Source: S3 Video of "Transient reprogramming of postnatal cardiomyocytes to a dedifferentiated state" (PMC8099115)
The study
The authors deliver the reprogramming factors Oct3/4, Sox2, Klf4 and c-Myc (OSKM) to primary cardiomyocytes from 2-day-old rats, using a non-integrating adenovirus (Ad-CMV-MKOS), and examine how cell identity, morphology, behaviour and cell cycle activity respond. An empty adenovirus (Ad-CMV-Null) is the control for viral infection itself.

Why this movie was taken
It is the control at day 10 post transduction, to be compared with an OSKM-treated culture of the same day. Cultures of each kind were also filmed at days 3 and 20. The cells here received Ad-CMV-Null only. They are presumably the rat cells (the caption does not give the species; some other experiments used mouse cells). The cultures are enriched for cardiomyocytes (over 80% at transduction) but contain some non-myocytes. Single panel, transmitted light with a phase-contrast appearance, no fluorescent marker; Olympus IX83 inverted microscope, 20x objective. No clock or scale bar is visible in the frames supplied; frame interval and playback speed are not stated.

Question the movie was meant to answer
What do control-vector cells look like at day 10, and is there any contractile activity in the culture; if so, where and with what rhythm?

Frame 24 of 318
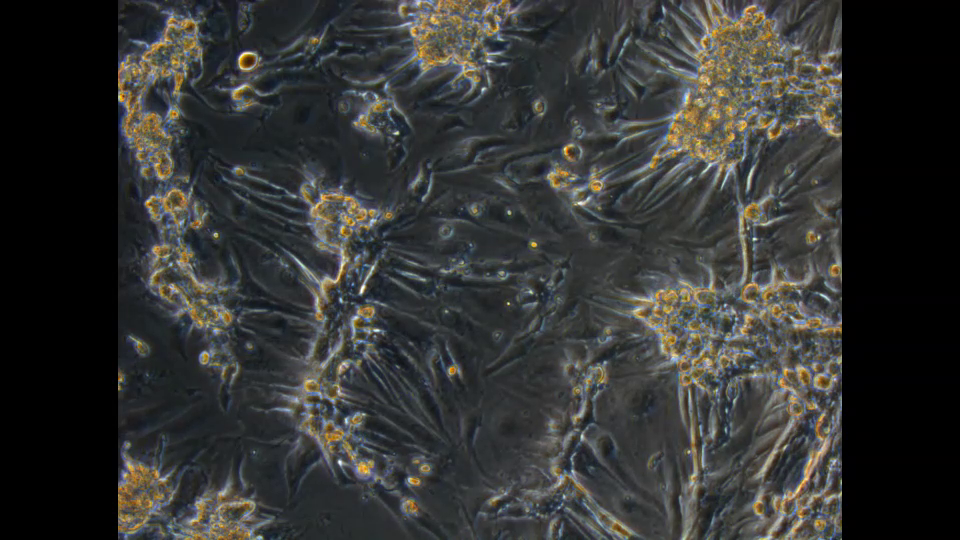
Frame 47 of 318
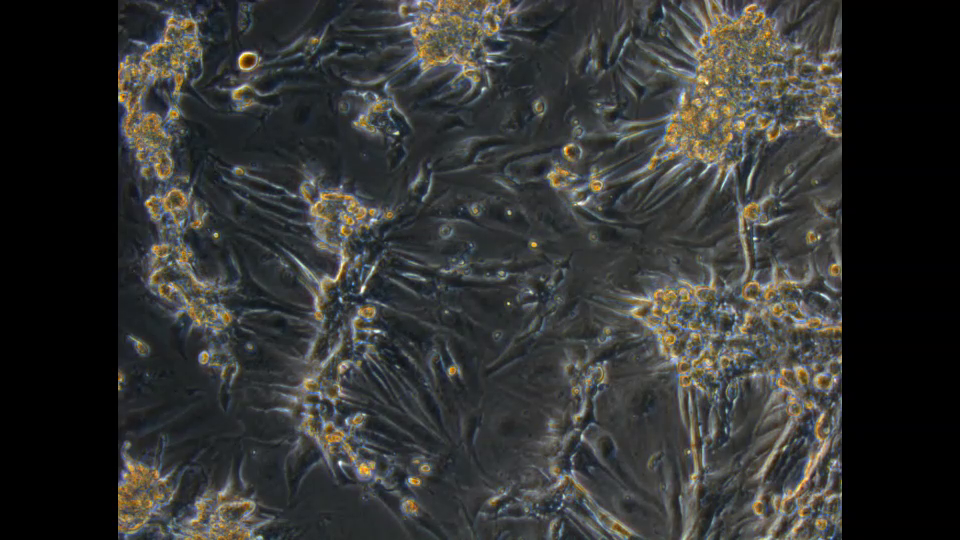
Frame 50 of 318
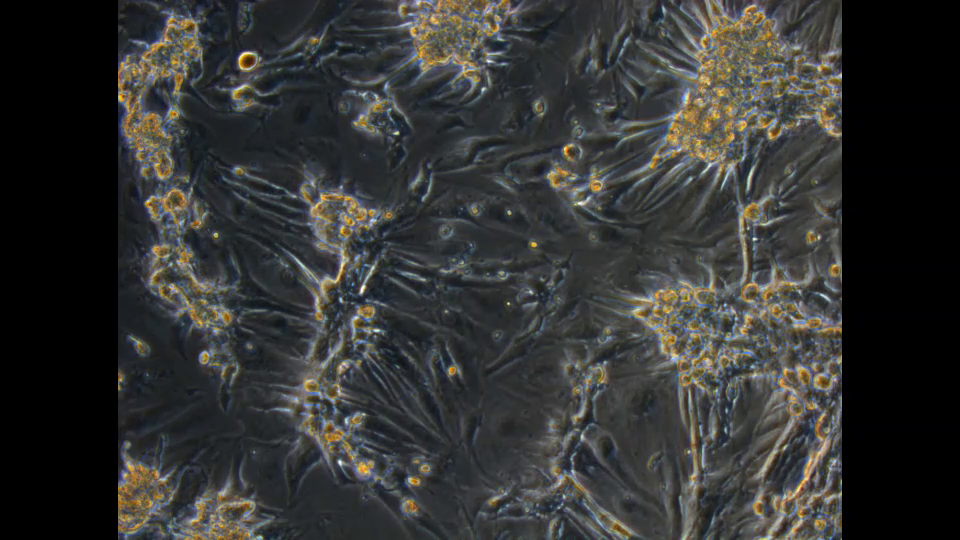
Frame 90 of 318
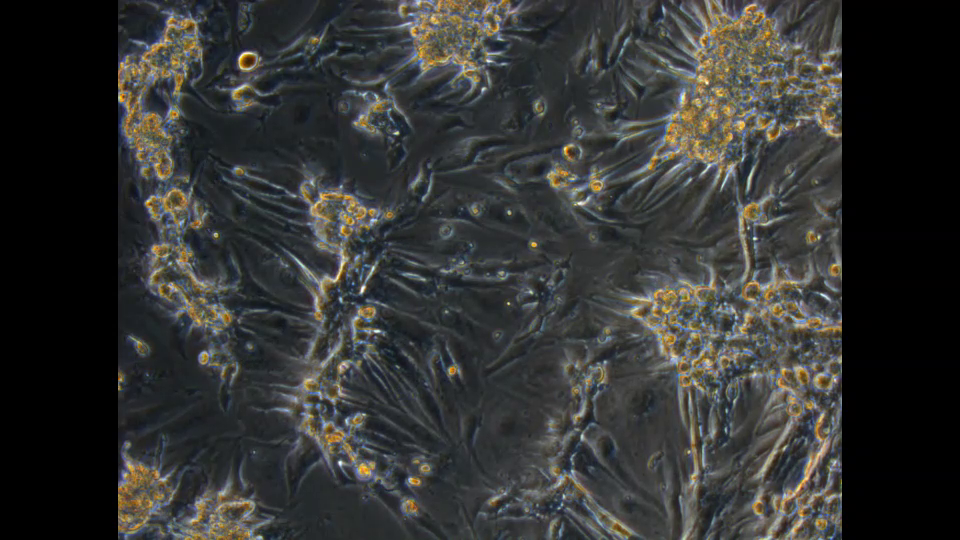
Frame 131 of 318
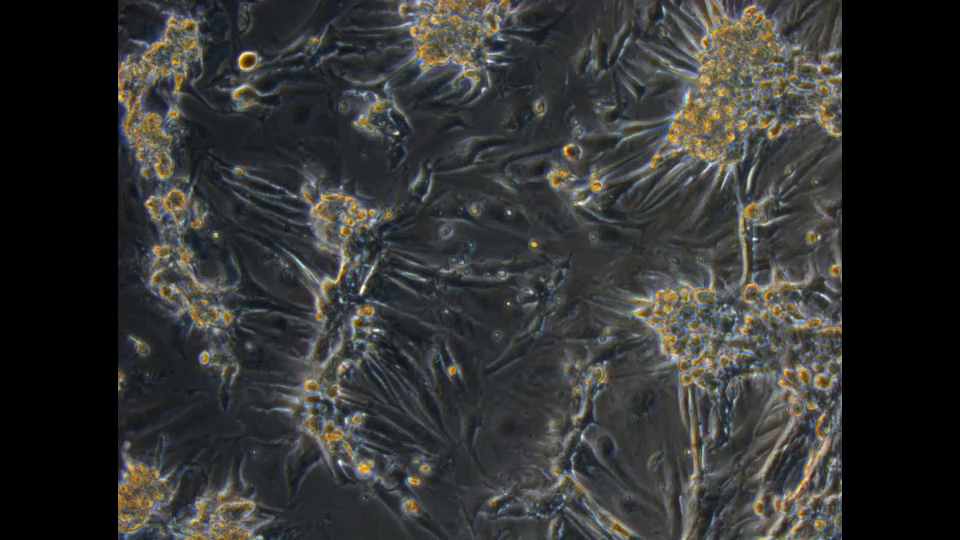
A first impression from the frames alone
A coupling interval that failed before frame 131 succeeds afterward, so a fixed recovery time cannot explain the switch. In the early part, the top-edge contractions at 37, 63 and 89 come about 13 frames after the onset of a shared beat and 16 after that cluster's previous contraction, yet the field does not follow. At frame 141 the cluster contracts about 16 frames after its last beat and no later after the shared beat than before, and the field follows at 144. Shared beats then recur with gaps as short as 13 frames. Either conduction or excitability changed within a few beats, or the relation between the sources changed. Established knowledge: cardiac tissue can be bistable between two-to-one and one-to-one responses at the same driving rate, because a short preceding interval shortens refractoriness. That could sustain the fast state but does not explain its first beat, which followed a full long interval. A spontaneous state switch during undisturbed recording is worth a second look.

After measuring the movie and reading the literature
Heart-cell clusters abruptly stop skipping every second beat
In one dish of control heart cells, a fast-beating cluster was at first followed by the rest of the field only every second beat and then on all 11 of its next beats, and at least one impulse that got through came sooner after the previous field beat than all four that had failed.

What cannot be tested comes first: the movie shows motion, not voltage; it has no clock; and the switch happens once, in 1 of 6 movies.

A control culture holds several contracting clusters. Early on, the top-edge cluster beats alternately with the field and alone. Four of its solitary beats (37, 63, 89, 115) can be timed against a preceding field beat, and after each the field stays at rest. From 141 to 300, 11 of 11 top beats are followed. No drift, light step or break in cadence marks the change.

The first reader said that coupling intervals which had failed later succeeded. This holds, within limits. Only about 98 distinct images exist, so each time is good to one image, about 3.25 file frames. By strict bounds the blocked recoveries are 10-16 file frames; 1 of 11 conducted beats lies at 4-10, 4 of 11 overlap from below, and 6 of 11 match. A pulse fit gives 3.99±0.06 camera frames for both a blocked and a conducted beat. A fixed recovery limit therefore fails, if the top cluster drives the field.

That condition is supported but not proven. The delay from top to field is much tighter than chance alignment gives (p = 0.0003, n = 11). A common source out of view would look the same, and the field moves right side first, which does not suit simple spread from the top.

Two points go against the first reading. The source did not keep one rate: its mean interval rose from 3.9 to 4.9 camera frames, because its cycle is longer after a shared beat than after a blocked one. This favours two-way coupling and makes coupled-oscillator locking a serious rival. And the first fast beat, which was to show that beat history is not enough, is earlier than the blocked beats only in the fit, not by strict bounds.

The likeliest account is 2:1 exit block at a weak junction, released once and then sustained because short cycles shorten recovery; field contractions do shorten. The trigger is unknown. At the lower left, 5 of 11 later beats drop out in a way an ordinary fixed limit could explain.

The source paper's passages and figures that I opened report only that beating returned. Spontaneous loss and return of synchrony through fibroblasts is published, as are 2:1 isthmus block and parasystolic locking. This is one new instance of a known kind.

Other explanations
1. Fixed recovery limit for the field: 1 of 11 conducted beats is strictly earlier than 4 of 4 blocked beats, which excludes it if the top cluster drives the field and motion tracks excitation. About 7%.
2. Two mutually coupled oscillators changing from 2:1 to 1:1 locking, without true block. For: the top interval is 5.1-5.6 after shared beats and 2.5-3.0 after blocked beats in the slow state, 3.3-5.9 in the fast state, so the field seems to act back; the top slows after the switch. Against: tight top-to-field delay. About 20%.
3. Unseen common pacemaker, perhaps off the right edge. For: right side moves first. The null test cannot exclude it, since a common source would also give a tight delay. About 10%.
4. Splice, drift, light change: not seen. About 2%; a capture pause or a medium or temperature change cannot be excluded.
5. Passive pulling: about 1%.
Comparison within the movie: after 131 the lower-left cluster misses 5 of 11 field beats. Blocked recoveries 3.05-4.17, conducted 4.20 and above, compatible with an ordinary fixed limit, though the gap of 0.03 is far below timing error and so not a measured threshold.

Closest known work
Nearest opened: PMC3123623, myocytes joined through a fibroblast spontaneously lose and regain synchrony. Same: spontaneous change of locking across a weak link. Differs: single cells; no 2:1-to-1:1 step or recovery test in the passages read. What is left as new is only the beat-by-beat comparison of blocked and conducted recoveries across one spontaneous switch.
PMC6610482 (opened): 2:1 block at a narrow-to-wide isthmus of hiPSC atrial-like cells; driven by pacing rate, no spontaneous release in the passages read.
PMC12900431 (opened): phase resetting, modulated parasystole and 2:1 locking; optogenetic spheroids and ECG models, not cluster-to-sheet switching.
PMC4452796 (opened): unstable spontaneous rates in neonatal rat monolayers; no 2:1 switch in the passages read; cites Bub 2003 on spontaneous start and end of complex rhythms in cardiac culture (not read).
PMC21500 (Bub 1998): not available. PMC8178324: listing only.
2:1/1:1 bistability in cardiac muscle is established knowledge; no open paper on it came up.

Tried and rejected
Whole-frame difference: misses top-cluster beats. Difference from rest for the top cluster: no true rest; replaced by principal component. Dense optical flow: no output, not used. Delay lengthening before the switch: not upheld. Shorter contraction of beat 131 as cause: fit 1.55, but onset and duration trade off. New activation order at the switch: not found. First fast beat strictly earlier than the blocked ones: not upheld by frame bounds. Difference maps at 11, 37, 89 carry compression noise, so absence of field beats rests on the field signal instead.

